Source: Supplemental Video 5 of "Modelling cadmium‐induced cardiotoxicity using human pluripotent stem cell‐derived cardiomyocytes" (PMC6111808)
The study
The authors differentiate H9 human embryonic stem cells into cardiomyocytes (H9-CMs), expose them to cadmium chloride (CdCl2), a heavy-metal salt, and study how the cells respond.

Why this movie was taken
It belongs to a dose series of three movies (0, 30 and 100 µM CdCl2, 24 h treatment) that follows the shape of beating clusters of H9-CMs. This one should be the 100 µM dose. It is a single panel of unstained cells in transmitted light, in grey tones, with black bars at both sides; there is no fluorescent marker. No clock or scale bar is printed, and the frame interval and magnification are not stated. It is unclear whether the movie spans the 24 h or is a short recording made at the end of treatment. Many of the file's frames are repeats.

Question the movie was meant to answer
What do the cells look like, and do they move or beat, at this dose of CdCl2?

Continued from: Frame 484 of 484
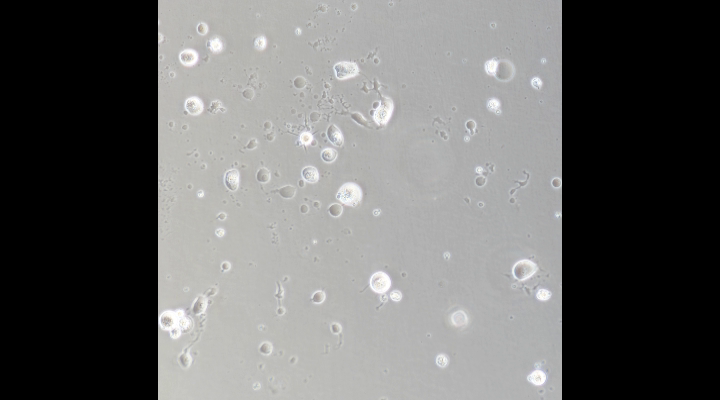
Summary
Healthy H9-CMs adhere to one another, couple electrically and shorten together as calcium rises. Here no such organisation is present at frame 1: rounded or tailed single cells, small clumps and remnants lie scattered on mostly bare dish. Cadmium can cause this by damaging mitochondria, thiols and cadherin adhesion, but the movie shows only the outcome. The medium swings at the start (frames 1–21), then drifts one way to about frame 342, carrying a loose body, probably a detached cell or remnant, past and probably above the edge of the round fibre-bearing cell without lasting attachment; higher material moves faster. From about frame 346 the flow surges and swings back and forth, strongest near 357 and fading after 394, with a late surge (478) and near-stall (484). Floating objects across the field reverse together, and background brightness changes with the swings, so sloshing of the medium after dish disturbance is the likeliest cause. The teardrop-shaped and fibre-bearing cells keep their outlines and processes throughout, while the large granular cell and some smaller ones rock slightly in step with the fluid. Comparing first and last frames, one small bright cell has crept downstream by about half its width. No attached cell visibly contracts, blebs or crawls. Unchanged fine processes, motion blur and the smooth beats of the paper's untreated movies all suggest a short recording rather than a 24 h time-lapse, although its duration is unknown.

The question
The movie answers most of it. Appearance is clear: frames 1 and 484 show isolated, mostly rounded cells, smooth grey bodies and debris, with no spread cluster. Movement is mostly passive: drift and swinging move floating material and rock or displace weakly held cells. In the matched untreated movie, spread clusters shorten about every 70–85 frames with movement clearly above that of the settled cells here, so regular beating of that kind would have shown several times in this field. The presumed 30 µM movie keeps spread cells and small clusters, and those sampled did not beat either. Weak or rare contractions could still be missed, and areas outside the view were not sampled. Untreated digested cultures also contain still, round single cells, so rounding alone is not specific to cadmium, but they keep beating clusters, which are missing here. If this is the 100 µM movie, as the file order and comparison suggest, it fits severe toxicity with lost adhesion and coordinated beating. It cannot establish death.

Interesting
1. Smooth grey bodies coexist with bright granular cells, and one bright cell sits against a large smooth sphere in frames 1–484. These may be different stages or routes of death, such as swelling with membrane leakage versus shrinkage; the sphere could be a bleb or a neighbour. A similar cell and sphere appear in the untreated movie, so this pairing is not specific to cadmium. Confidence is low. Time-lapse with annexin V, propidium iodide and a membrane dye would test this.

2. Anchorage differs: a small bright cell and nearby specks creep downstream, the large granular cell rocks in step with the fluid, and the teardrop-shaped and fibre-bearing cells do not move. The difference in movement is clear; that remaining adhesions cause it is moderately likely, since size and height also matter. Controlled shear with vinculin or integrin staining would test it.

3. Branched and granular remnants persist on the dish despite flow. They may be retraction fibres or adhesive footprints recording where spread cells once lay. In HeLa cells, enzymatic detachment also leaves retraction fibres as cells round up (PMC10165398), so digestion could have made some of them. Confidence is low to moderate. Membrane and integrin labelling before CdCl2, followed by imaging through retraction, with a digestion control, could show their origin.

